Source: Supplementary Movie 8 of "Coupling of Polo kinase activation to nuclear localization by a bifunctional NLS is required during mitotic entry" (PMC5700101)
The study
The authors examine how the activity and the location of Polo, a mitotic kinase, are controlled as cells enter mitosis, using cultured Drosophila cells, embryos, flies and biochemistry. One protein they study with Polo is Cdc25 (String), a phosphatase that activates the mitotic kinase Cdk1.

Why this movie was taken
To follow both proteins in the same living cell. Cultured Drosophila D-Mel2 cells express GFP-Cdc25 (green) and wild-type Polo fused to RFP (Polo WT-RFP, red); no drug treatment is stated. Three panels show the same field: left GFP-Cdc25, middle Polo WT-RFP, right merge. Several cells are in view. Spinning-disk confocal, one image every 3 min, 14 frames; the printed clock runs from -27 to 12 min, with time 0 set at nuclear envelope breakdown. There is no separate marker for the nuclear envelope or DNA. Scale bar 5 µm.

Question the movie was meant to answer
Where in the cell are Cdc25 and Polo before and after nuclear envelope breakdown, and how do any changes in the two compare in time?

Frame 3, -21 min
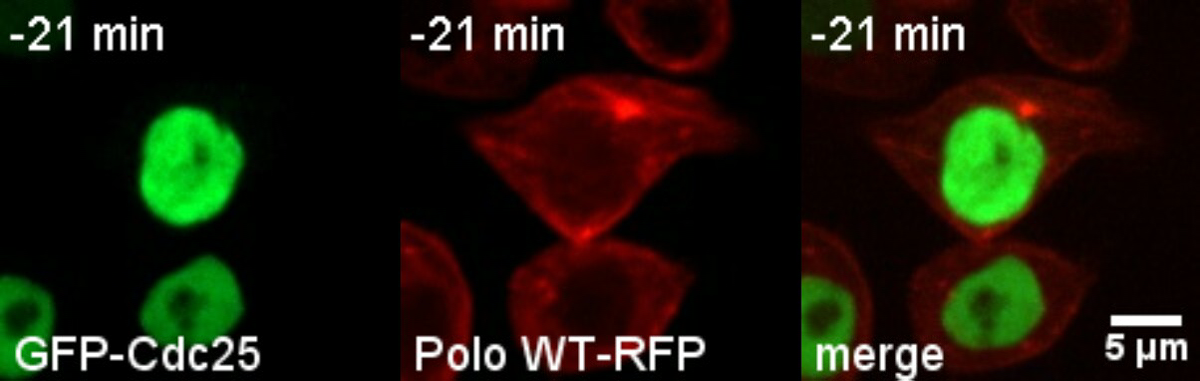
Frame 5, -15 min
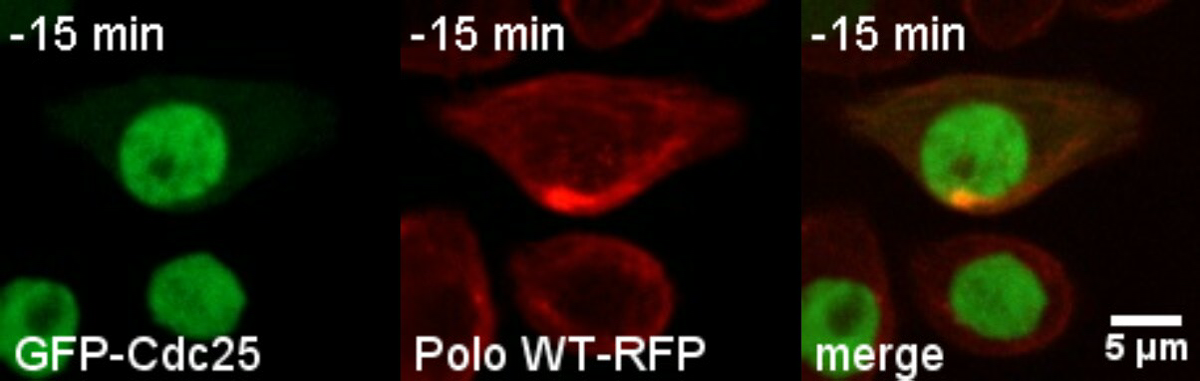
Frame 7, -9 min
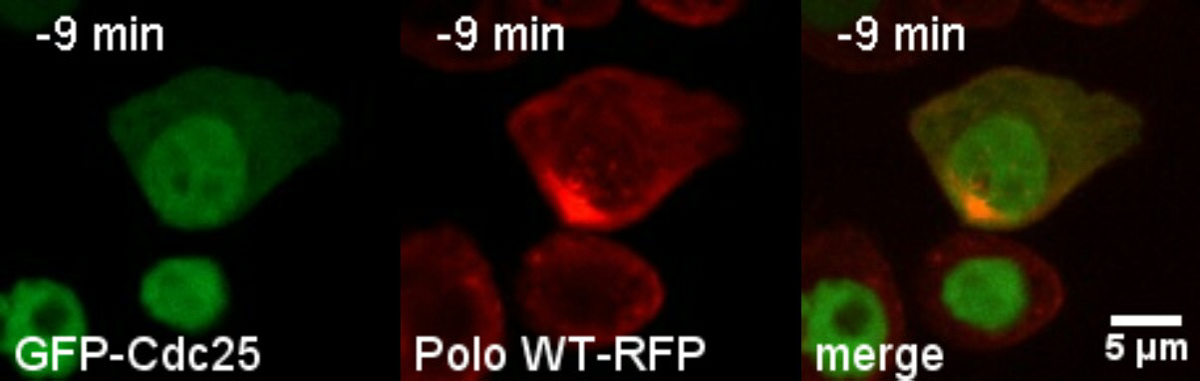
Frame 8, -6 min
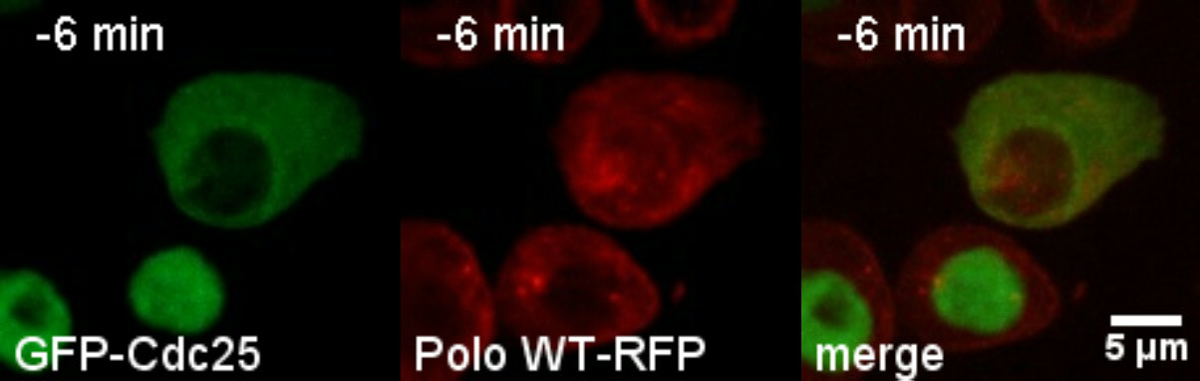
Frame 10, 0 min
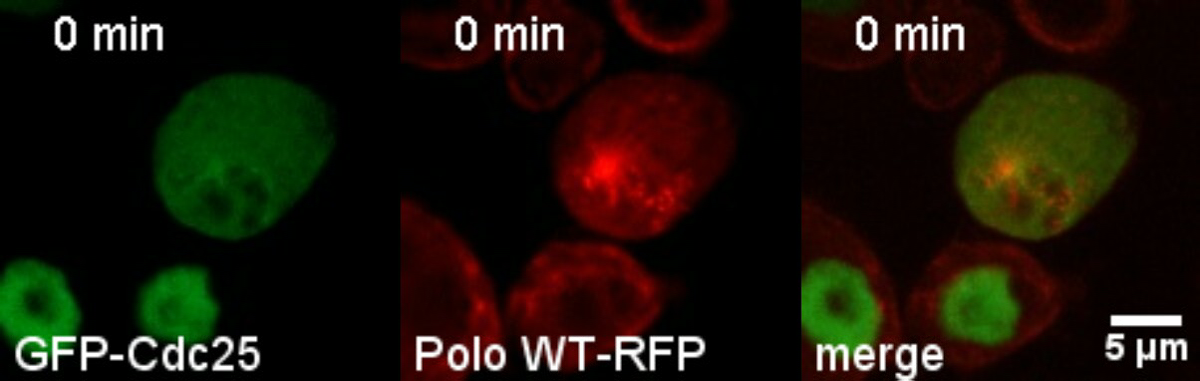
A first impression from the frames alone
Cdc25 and Polo cross a still-sharp nuclear boundary in opposite directions. Seen: GFP-Cdc25 falls in the nucleus and fills the cytoplasm from -15 min. By -6 and -3 min it is depleted inside a sharp nuclear outline, while diffuse Polo inside that outline rises to at least the cytoplasmic level. Known: a passive leak can only equalise a free protein and cannot reverse its gradient. Inference: transport or retention is regulated separately for each protein before breakdown, so both share compartments for several minutes while trading places. The time of overlap, rather than the end state, may be when they can meet. Overlying cytoplasm would carry Cdc25 too, so it cannot supply most of the nuclear Polo.

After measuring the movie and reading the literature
Cdc25 leaves the nucleus as Polo enters
In the minutes before the nucleus breaks down, the phosphatase Cdc25 moves from the nucleus to the cytoplasm while the kinase Polo builds up inside the still-outlined nucleus, as the source paper itself reports and plots in ten cells.

What is missing comes first. No movie has both proteins with a lamin marker, an inert reporter of leakage, or a Crm1 block, so the cause of the exchange cannot be tested here. The movie shows one dividing double-labelled cell (1 of 1).

As that cell prepares to divide, Cdc25 leaves the nucleus and Polo enters. GFP-Cdc25 falls from six times the cytoplasmic level at -15 min to about 0.3 at -6 and -3, while the cytoplasm fills; the low value holds for every boundary threshold tried (0.25-0.35). Polo rises from about 0.6 to 1.2 of the whole cytoplasm, and the dimmer nuclear pixels rise too. A non-dividing neighbour changes little up to -3 min.

Several measurements go against the stronger reading. Beside the nucleus, Polo only reaches parity (0.94-0.99, then 1.02-1.06), its 25th percentile stays below the ring, and there is no Polo edge. So this cell shows a reversed gradient for Cdc25 but not for Polo. In Movie 7 Cdc25 reverses only to 0.69-0.81 and is back at 1.3-1.4 by -3 with lamin in place; T182A Polo starts to rise at -3 in Movie 4. A weakening barrier in the last 3 min is therefore possible, and leakage past continuous lamin is published for chicken cells. Summed GFP also falls about 40%, so some Cdc25 loss is not excluded.

Other evidence favours selective handling from -15 to -6. Wild-type Polo reaches 1.68-1.91 at -3 with lamin intact (Movie 3, 1 cell), T182D passes 1 at -45 (Movie 5, 1 cell), and T182A stays out through -6 (Movie 4, 1 cell). In the paper's ten-cell plots T182A and NLS7A stay low until near breakdown. Polo inhibition leaves Cdc25 merely spreading over an hour or more. That transport or retention is regulated separately is inferred; export versus loss of import is unresolved.

The finding is in the source. Fig. 4b shows this cell; Fig. 4c plots the crossing curves in ten cells, and the legend states that exclusion coincides with import. The text says Polo phosphorylates Cdc25 in the nucleus to make it leave, and Fig. 7 draws that meeting. The idea that overlap is when they can meet is thus also the authors'. Nothing beyond a missing leak control remains. The observation is real and already reported; interest is low.

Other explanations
1. General loss of the barrier before lamin disperses, about 8% as main cause; a contribution at -3 is plausible. For: Cdc25 at -3 in Movie 7 is 1.3-1.4 with lamin in place; T182A reaches 0.14-0.19 at -3; Polo in Movie 8 only reaches local parity; chicken DT40 nuclei leak 3xGFP-NLS while lamin B1 looks continuous (PMC8823707). Against: Cdc25 0.25-0.35 in Movie 8; T182A and NLS7A out at -6. These are different cells, so the exclusion of this rival is indirect.
2. Cytoplasm above or below the nucleus supplies nuclear Polo, about 4%. For: no Polo edge at -6 and -3. Against: treating all nuclear Cdc25 as overlap and removing the same share of Polo leaves 1.20-1.23 (-6) and 1.32-1.35 (-3) of whole cytoplasm, 0.91-0.98 and 1.03-1.09 of the ring. The correction assumes both proteins share the overlying cytoplasm equally; Polo on structures would break it.
3. Cdc25 loss rather than movement, not excluded as a contributor, under 5% as main cause. For: summed GFP in the cell falls 18.4 to 11.2 (-18 to -3; one plane, early saturation). Against: cytoplasmic GFP rises tenfold.
4. Bleaching, gain, saturation: under 2%; neighbour nucleus stable.

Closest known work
PMC5700101 (source, opened): same cell and same observation, quantified in 10 cells with the same explanation; nothing is left as new except that it has no inert leak reporter or Crm1 block that I found.
PMC8823707 (opened, find passages): chicken DT40 nuclei lose barrier function with continuous lamin; CDC25A/B leave chromatin in early prophase. Same: changes before lamin breakdown. Differs: species, chromatin proteomics, a leaking NLS reporter, no opposed Polo/Cdc25 exchange in the passages read.
PMC11682627 (opened, find passages): Polo/Map205 in fly cells; the passage returned does not report the exchange.
PMC3154958 (not opened): Polo, Greatwall, PP2A-Tws. The source's Discussion likens Cdc25 exclusion to Greatwall's; I did not open that original.

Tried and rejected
Bleaching or gain; saturation; puncta as the source of the rise; boundary-threshold choice (Cdc25 stable at 0.25-0.35); overlap as main source of Polo. Claim of a reversed Polo gradient within Movie 8 itself: rejected, only local parity. Early Movie 7 cytoplasm could not be measured before -15.

